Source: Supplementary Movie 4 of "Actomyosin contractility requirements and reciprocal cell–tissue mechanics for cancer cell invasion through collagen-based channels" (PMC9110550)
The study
The authors use a two-photon laser to cut straight, empty microtracks of defined width (about 3 to 21 µm) into a dense 3D collagen gel, seed human HT1080 fibrosarcoma cells over the track entrances, and test what actomyosin contractility does during migration in the tracks. A broad MMP inhibitor (GM6001) is present throughout to keep the collagen intact.

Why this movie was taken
It compares control and contractility-inhibited cells. Top panel: MQ, taken to be the water vehicle control. Bottom panel: Y-27632, an inhibitor of the Rho-associated kinase ROCK (20 µM in the migration experiments). Grey is transmitted light; red is the nuclear marker H2B-eGFP, shown in false colour. Tracks run horizontally; the bright red area on the left is probably the mass of seeded cells at the gel edge. The track width is not printed; it is probably the narrow type, but this is unsure. Frames are 4 min apart, from 00:00 to 19:28 (h:min). Scale bar 100 µm.

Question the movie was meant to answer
Does ROCK inhibition affect how cells enter and move in the tracks, and their shape?

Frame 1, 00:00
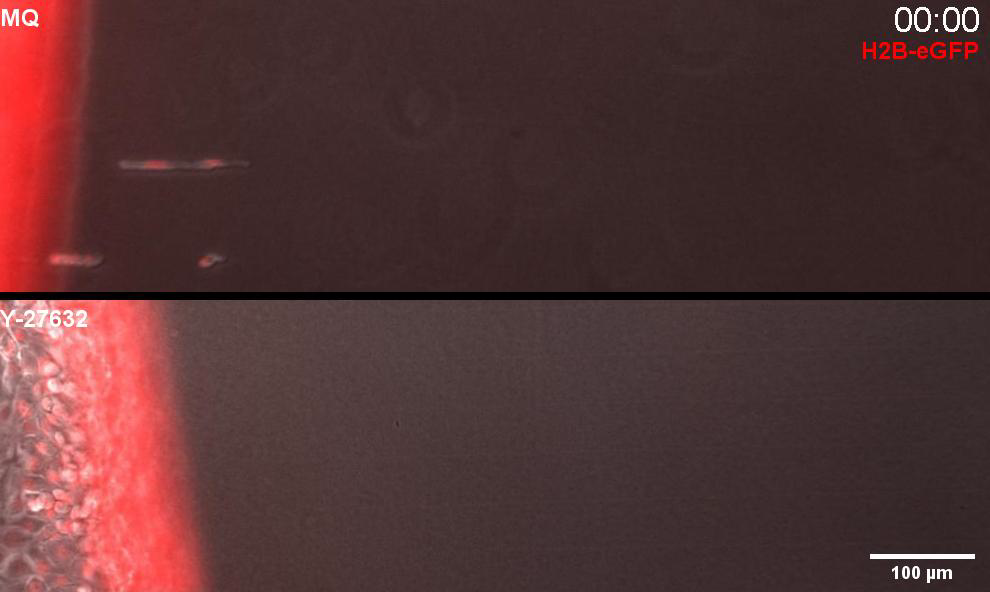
HT1080 fibrosarcoma cells are leaving a crowded seeded population for empty tunnels in collagen. With MMPs blocked by GM6001, they cannot readily digest the matrix, so the laser-cut tracks are the main way in, and the stiff nucleus, marked by H2B-eGFP, is probably the bulkiest part to fit through. In other confined cells, actin polymerisation and adhesion extend the front, while ROCK keeps myosin II active, partly by restraining myosin phosphatase, so that the cortex contracts, the rear retracts and the nucleus is moved along. Y-27632 weakens that contractile arm; the experiment asks whether entry, movement and cell shape depend on it.

The control cells have already begun invading. In one track two nuclear signals sit in single file within a thin, continuous strand about 120 µm long, most likely at least two cells end to end, each moulded by the walls; the rear signal is clearly the larger, so it could hold overlapping nuclei. In the next track one cell is at the gel edge, and a much shorter cell lies ahead of it. Under Y-27632, rounded and spread cells crowd behind the edge, but none is visible in the gel beyond. This is a starting difference, which could reflect seeding or entry timing as well as ROCK inhibition, and one frame cannot show whether any cell is moving.

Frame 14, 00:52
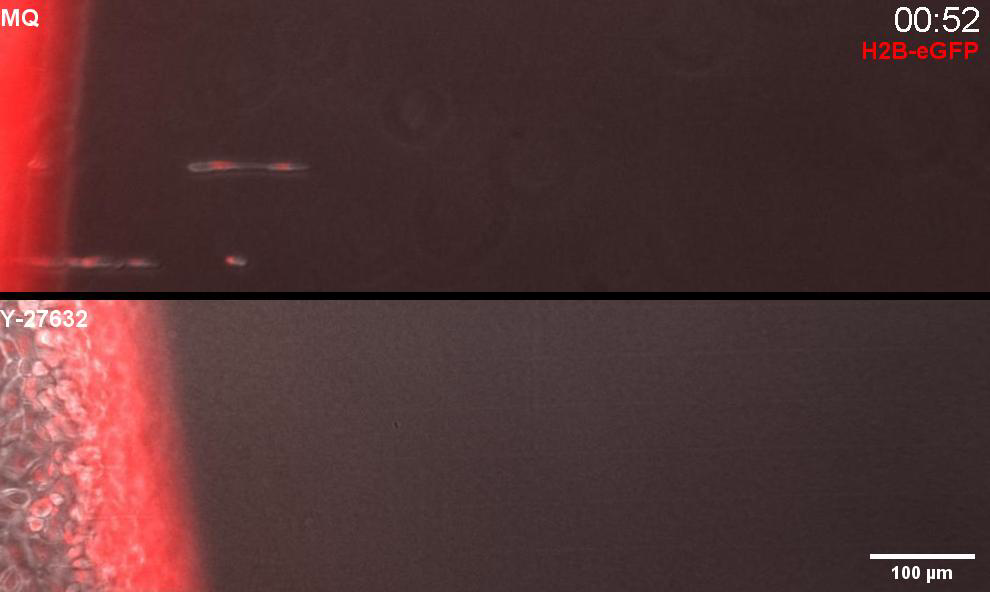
The control cells are migrating with front and rear in step. In the first track, the strand has moved about 60–65 µm deeper in 52 min, just over 1 µm/min, at nearly constant length and with a blunt rear. Rear retraction is therefore keeping pace with protrusion, probably through ROCK-driven myosin II. Both nuclear signals advance as a thinner stretch appears between them, which fits at least two cells in file. A fresh nucleus now shows near the entrance behind them.

In the next track, the cell at the edge has extended into a file with two separate nuclei; two cells were probably overlapping earlier. The short cell ahead moved only about 25 µm, then stalled and became more compact from roughly 00:36, its nucleus still at its rear. Motility thus varies even with ROCK active.

Under Y-27632, cells behind the edge shift and change shape, so they remain active, but none is visible in the gel. It is too early to call this an entry block.

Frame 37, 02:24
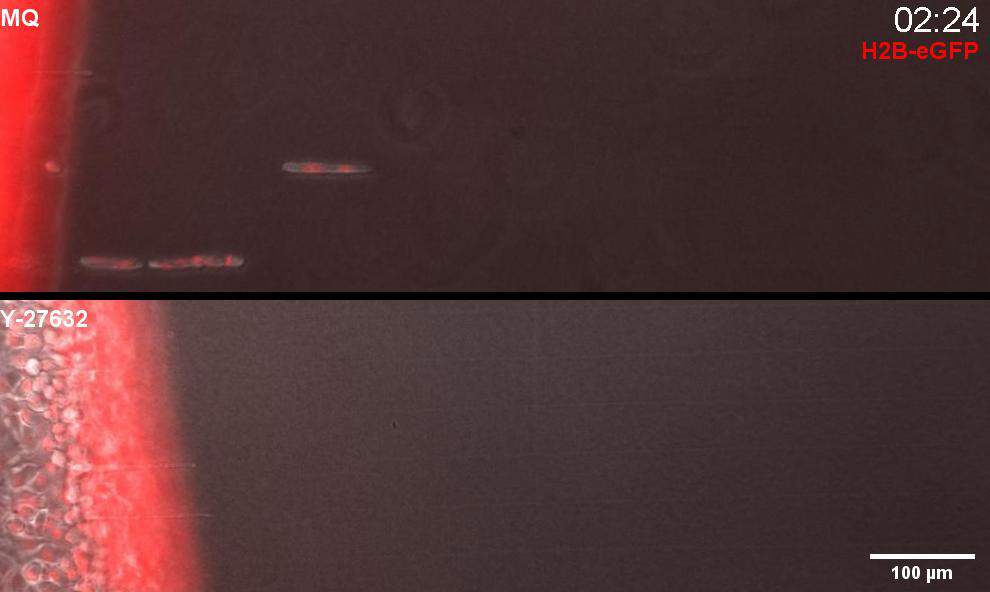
The control cells now differ by what lies ahead of them. In the first track, the free strand keeps retracting its rear at about 1 µm/min while its front slows, so it shortens by roughly a quarter and its nuclei draw closer. Contraction is outpacing protrusion for now. In the next track, the stalled cell never restarts; the file catches up with it by about 01:52, then packs up behind and leaves the gel edge. The front does not advance after contact, so the leader acts as a plug, and followers cannot pass or visibly push it.

Under Y-27632, cells are now sending very thin, straight processes into at least two tracks. One, visible from about 01:08, extends quickly and then slows, spanning about 110 µm with its tip just past the bright edge. No nucleus is visible within these processes. Protrusion therefore persists without normal ROCK activity, probably driven by actin polymerisation, while the cell body lags. Whether bodies will follow is open.

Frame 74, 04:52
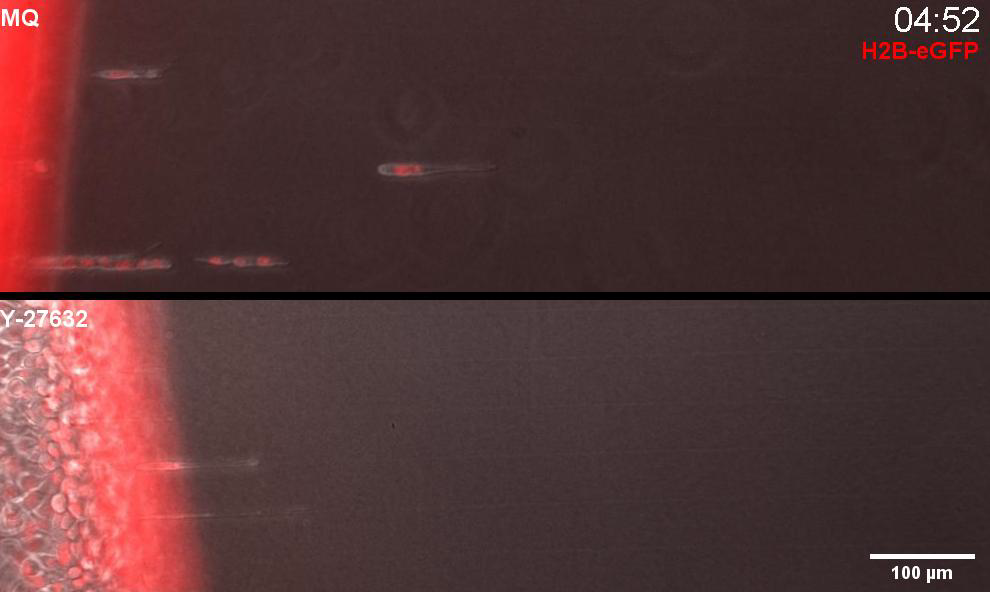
The control cells are still coupling nucleus to rear, but their cycles of protrusion and retraction have shifted. The free strand slows, and from about 04:04 its front outruns its rear, re-extending to roughly 110 µm. Its nuclei now merge at the blunt rear behind one thin front, so how many cells it holds cannot be counted here. In the crowded track, the leading group pulls forward from about 03:00 and leaves a small body with no visible nucleus, which rounds up by 03:24; a nucleated neighbour then extends back beside it, so the body may be a pinched-off rear fragment. The front barely moves until 04:28, when the file surges, its front by over 30 µm, and three nuclei separate from those behind. The plug was therefore temporary; whether followers pushed is unclear. In a third track, a control cell follows its thin process with its nucleus and clears the edge by about 04:28.

Under Y-27632, both processes keep lengthening, one tip by nearly 90 µm without a visible nucleus. In the other, an H2B-eGFP signal in line with the process probably marks a nucleus entering at last. Entry thus seems delayed rather than blocked. Since control cells also lead with thin processes, the difference is more likely slow following of the body.

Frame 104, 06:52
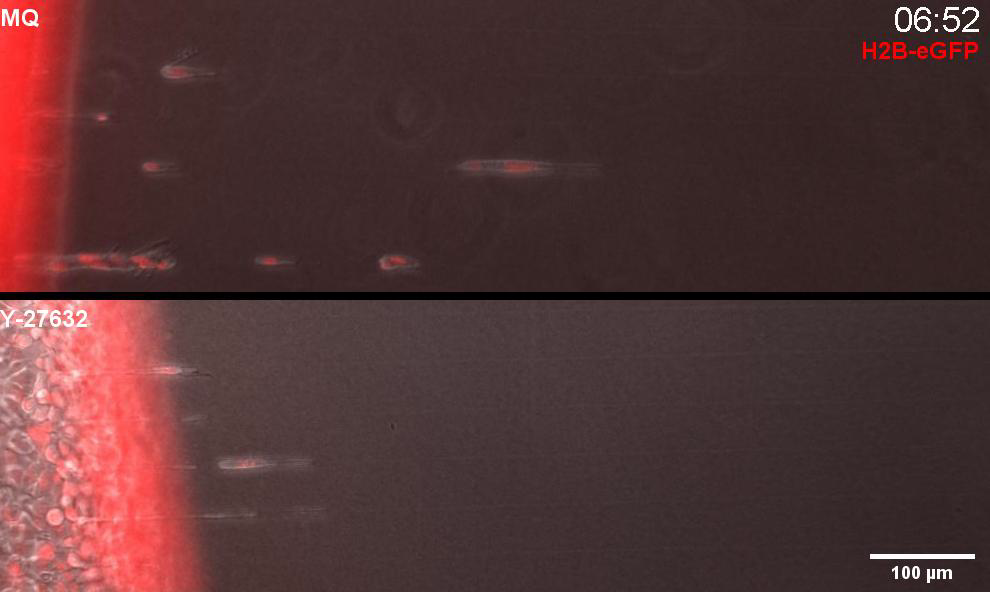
ROCK-inhibited cells can complete entry. In the track where the nucleus was entering, the Y-27632 cell carries it about 70 µm inward, and by roughly 06:12 its blunt rear clears the bright edge. Its rear then advances at about 0.7 µm/min, close to the free control strand's average, so residual myosin activity or front-driven pulling probably suffices. A second nucleus follows a process into another track. The lower process retracts and then appears to re-extend, with no clear nucleus: protrusion alone does not guarantee entry.

Control cells disperse instead of moving as a coupled file. The leading group outruns its neighbours by about 1 µm/min, so it needs no pushing from behind; one follower advances alone, while the rear file stays put. Oblique streaks beside it are probably collagen under traction, or side protrusions. The free strand elongates to about 135 µm and by about 06:12 shows three nuclei, a bright one between two dimmer ones. Its total H2B-eGFP signal has not risen, so the third was probably hidden by overlap rather than newly arrived. Two more control cells enter, one covering about 40 µm in the last 20 min.

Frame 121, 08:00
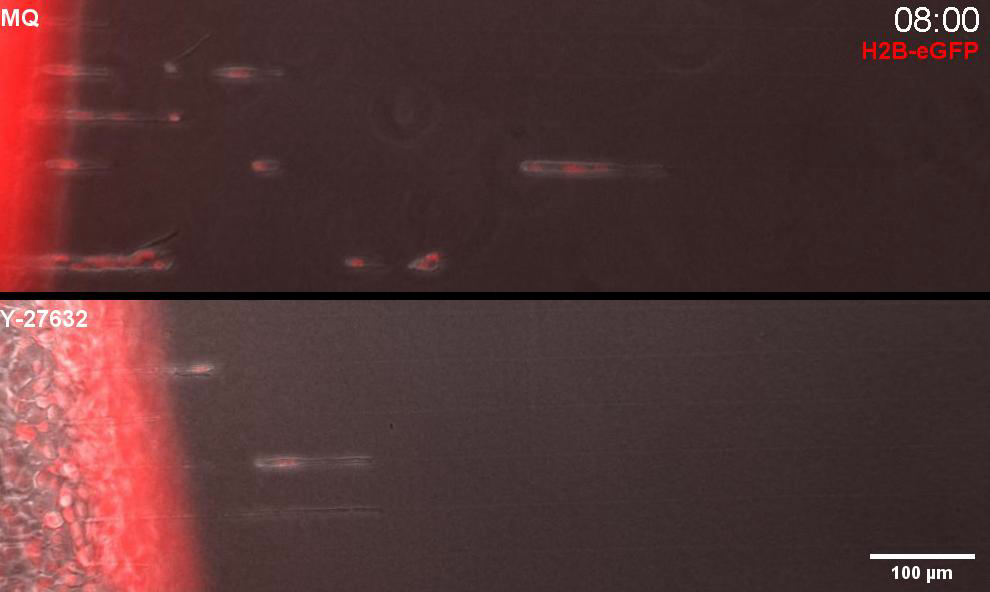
ROCK-inhibited cells still migrate, but the front now outruns the rear. The Y-27632 cell inside the gel advances its tip about 55 µm and its rear only 35 µm (about 0.5 µm/min), stretching to roughly 110 µm. This fits weakened rear contraction with protrusion spared. A second cell brings its nucleus up to a nearly stationary tip and clears the bright edge, so bodies can still catch up. The lowest process lengthens by about 50 µm with no visible nucleus, while a short one elsewhere disappears, probably retracted.

The three-nucleus control strand moves about 65 µm at constant length. A compact control cell behind it covers about 100 µm (1.5 µm/min), so fast migration needs no long front. In the crowded track, the follower closes on a slowing leader, but the rear file stays put, with a cell apparently bulging along the oblique streaks. In the uppermost track, a departing cell leaves a small body without a clear nucleus, probably a torn-off side protrusion, which strengthens that reading of the streaks.

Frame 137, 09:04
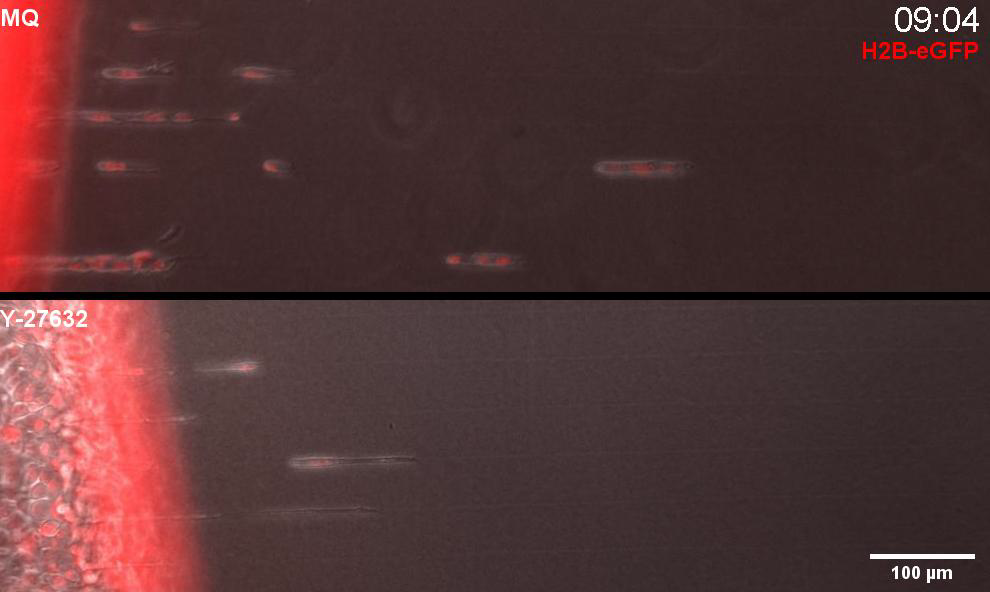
The control cells are in a contraction-dominated phase. The free three-nucleus strand retracts its rear about 70 µm (1.1 µm/min) while its front gains under 30 µm, shortening by about a third. In the crowded track, the follower reaches the leading group by about 08:20 and the two then advance together; the slowing leader regains over 1 µm/min, so contact does not always jam cells, though pushing is unproven. The compact cell that was so fast nearly stops in an open track, so speed is intermittent. The rear file stays put, and the oblique streak beside it now ends as a separate piece, possibly a severed side protrusion.

The Y-27632 cells keep invading more slowly. The deeper one moves its rear about 30 µm and its front 40 µm, reaching about 120 µm long. The upper one moves its nucleus roughly 43 µm to just behind its tip but trails a thin tail of about 50 µm, which fits weak rear retraction. The lowest process makes no net advance and still shows no nucleus.

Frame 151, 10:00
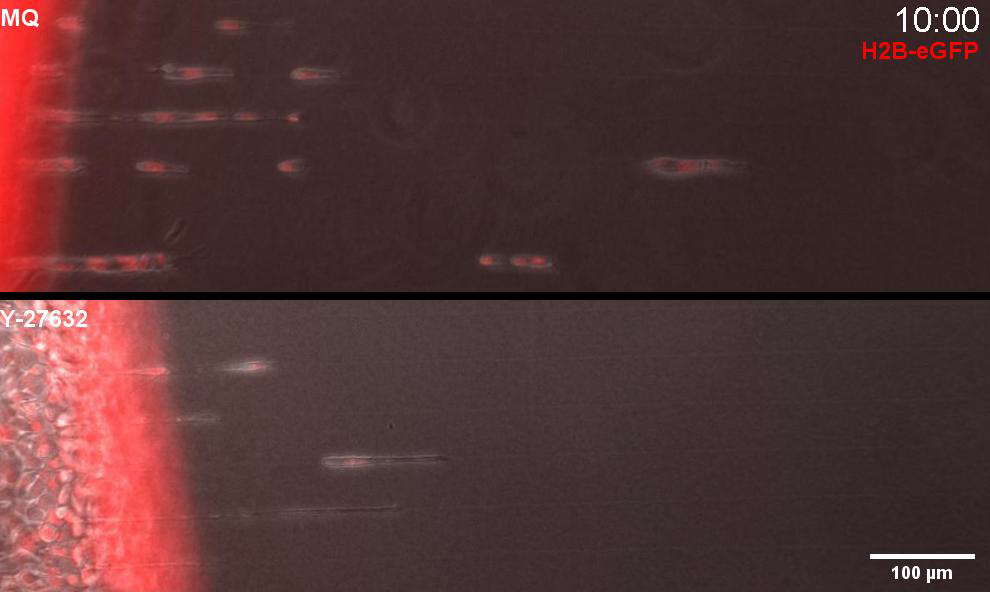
The ROCK-inhibited cells can still retract their rears, just slowly. The deeper Y-27632 cell moves both ends about 30 µm (near 0.55 µm/min), holding its long, thin front at a total length of about 120 µm. The upper cell pulls in its tail by about 25 µm while its tip gains only about 10 µm, so the trailing tail is a delay, not a failure; residual myosin activity or elastic recoil could do this. A follower's nucleus reaches the edge of the bright zone. The lowest process gains about 20 µm, still without a nucleus.

Control cells mostly travel faster. The uppermost covers about 90 µm (1.6 µm/min), and the two files below it move about 55–60 µm, one separating from the cells at the edge. The free strand bunches its three nuclei in a broadened rear behind a tapered front, consistent with rear contraction. The leading group slows to 0.55 µm/min as a gap opens within it, so speeds overlap between treatments. In the stalled file, the bulging nucleus returns in line, so the sideways excursion was reversible.

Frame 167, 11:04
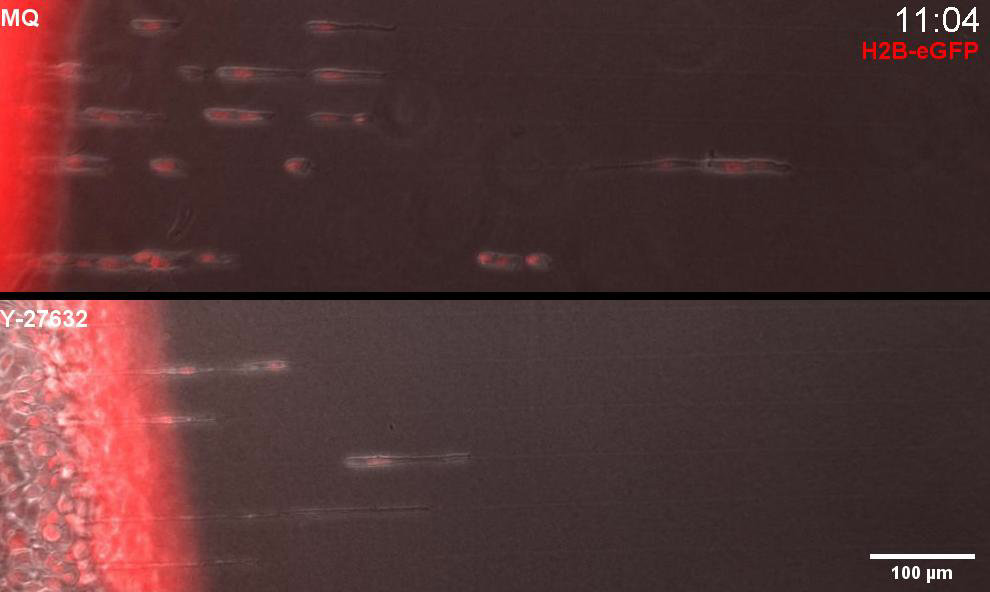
The control cells are loosening their files by moving independently. In the deepest strand, the two leading nuclei advance with the tip (about 45 µm), while the rearmost nucleus stays put and a thin process grows back toward the entrance. The span reaches over 200 µm, which supports separate cells and suggests the rear one is repolarising. The long-stalled file restarts: from about 10:30 a lead nucleus leaves the cluster and the front gains roughly 50 µm, while the oblique piece stays behind. The leading group in that track makes no net advance, and its middle nucleus drifts back toward the rear one. The formerly fast compact cell remains nearly still, but the uppermost two cells cover about 80 µm each.

ROCK-inhibited cells keep invading slowly. The deeper one moves both ends only about 22 µm (0.35 µm/min), keeping its long front. The upper follower's nucleus clears the bright edge, and another nucleus moves up its nearly stationary process. The long process gains about 28 µm, and a further one emerges, neither with a visible nucleus: protrusion still precedes the body.

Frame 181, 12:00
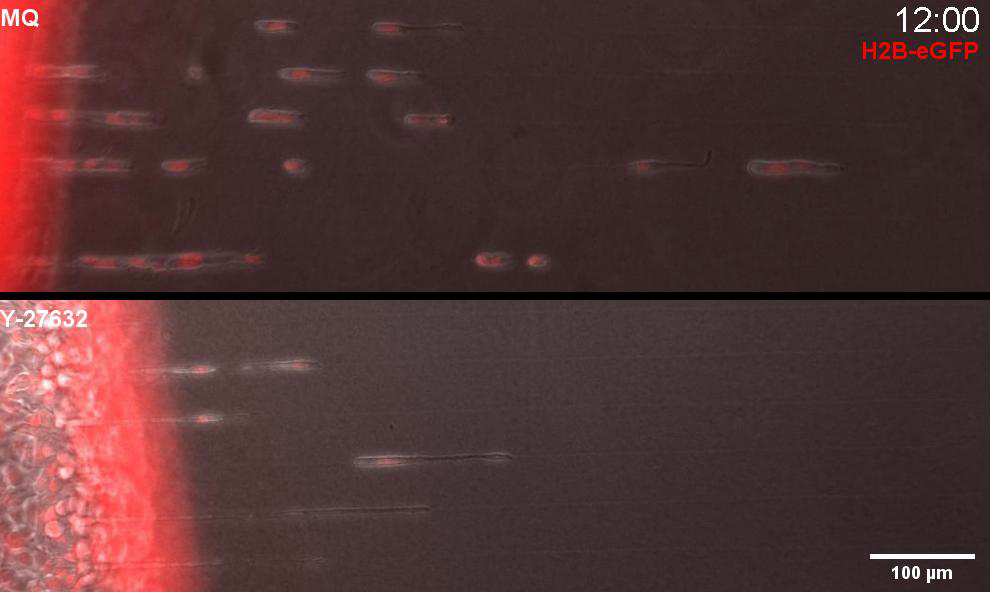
The control strand has split, which settles that it held more than one cell. From about 11:40 the leading part pulls clear with two of the three nuclei, a bright one ahead of a blunt rear and a dimmer one nearer the tip, its front gaining nearly 50 µm. The rear cell's nucleus drifts about 20 µm backward while its thin front stays caught at a hooked side branch, probably anchored in collagen. Other control cells travel faster: the uppermost follower covers about 115 µm (2 µm/min), gaining on its leader. The long-stalled file advances its front nuclei about 40 µm, and its rear leaves the edge, so contact does not permanently jam cells. The compact cell and the other leading group remain stalled.

The deeper Y-27632 cell shows the strongest front–rear mismatch yet: its tip gains about 40 µm, its nucleus and rear only 10–12 µm, stretching it to nearly 150 µm. That fits continued protrusion with too little contractile force to bring the body along. Entry continues elsewhere, as another nucleus moves about 35 µm up its process and clears the bright zone. The long process keeps its tip in place and still lacks a visible nucleus, while the lowest one races ahead by about 65 µm, also without one.

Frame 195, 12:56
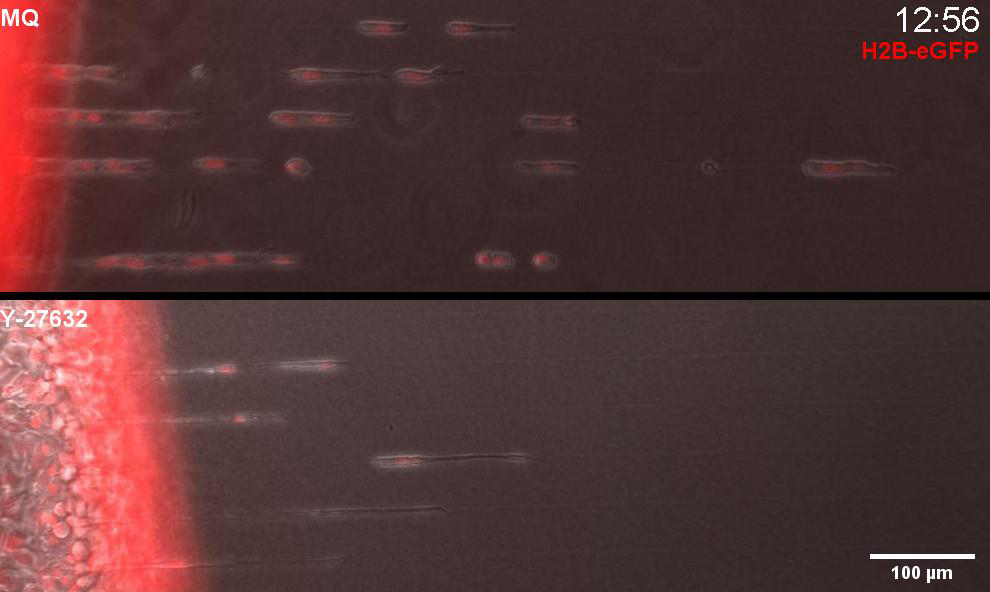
The control cells show that direction along a track is not fixed. After separating, the single-nucleus rear cell of the deepest strand reverses, carrying its nucleus about 90 µm toward the entrance (1.6 µm/min) while the two-nucleus leading part continues inward about 50 µm. By about 12:20 it has left a small body without a visible nucleus near its hooked branch, probably torn off where collagen anchored it. The earlier backward nuclear drift was therefore the start of repolarisation. Another control cell covers about 115 µm (2 µm/min), and the uppermost follower about 100 µm. The formerly fast compact cell is now nearly round and still; division or loss of polarity are possible, but neither is shown.

ROCK-inhibited cells are slow yet coordinated for now. The deeper one moves both ends only about 15 µm (0.3 µm/min), so its stretch to nearly 150 µm persists without growing. The three nuclei in the upper tracks advance 25–35 µm, the two with clear tips roughly in step with them, so nuclear transport survives ROCK inhibition. The long process gains about 10 µm, still without a visible nucleus.

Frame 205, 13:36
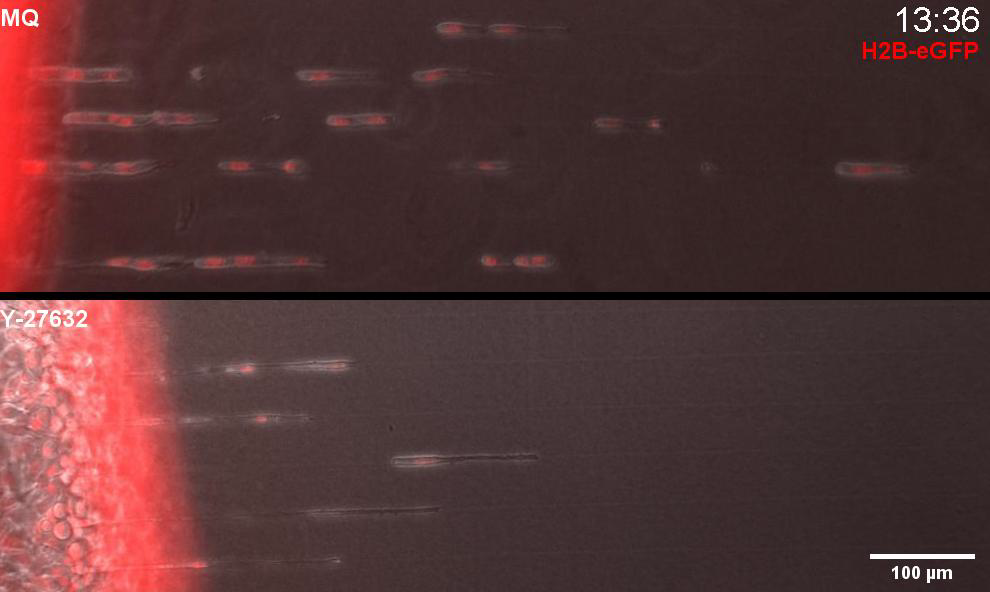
The ROCK-inhibited cells are still moving nuclei into extended fronts. The lowest process finally gains a body: an H2B-eGFP signal in line with it moves to the edge of the bright zone while its tip stays put, so nuclear arrival was delayed rather than absent. The deeper Y-27632 cell brings its rear forward about 18 µm and its tip only 9 µm, easing slightly from its most stretched state; residual contraction or stored tension could pull the rear in. Two nuclei in the upper tracks advance about 20 µm each, and the long process makes no net gain.

Control cells remain faster but not uniformly forward-moving. The reversing cell carries its nucleus another 60 µm toward the entrance (1.5 µm/min), so its new polarity persists. The uppermost follower covers about 70 µm and nearly catches its leader. In the stalled leading group, the middle nucleus leaves its rear neighbour and joins the front one without net advance, so cells can shuttle within a jam. The long file behind opens a gap between its nuclei, while the rounded cell stays still as its follower approaches.

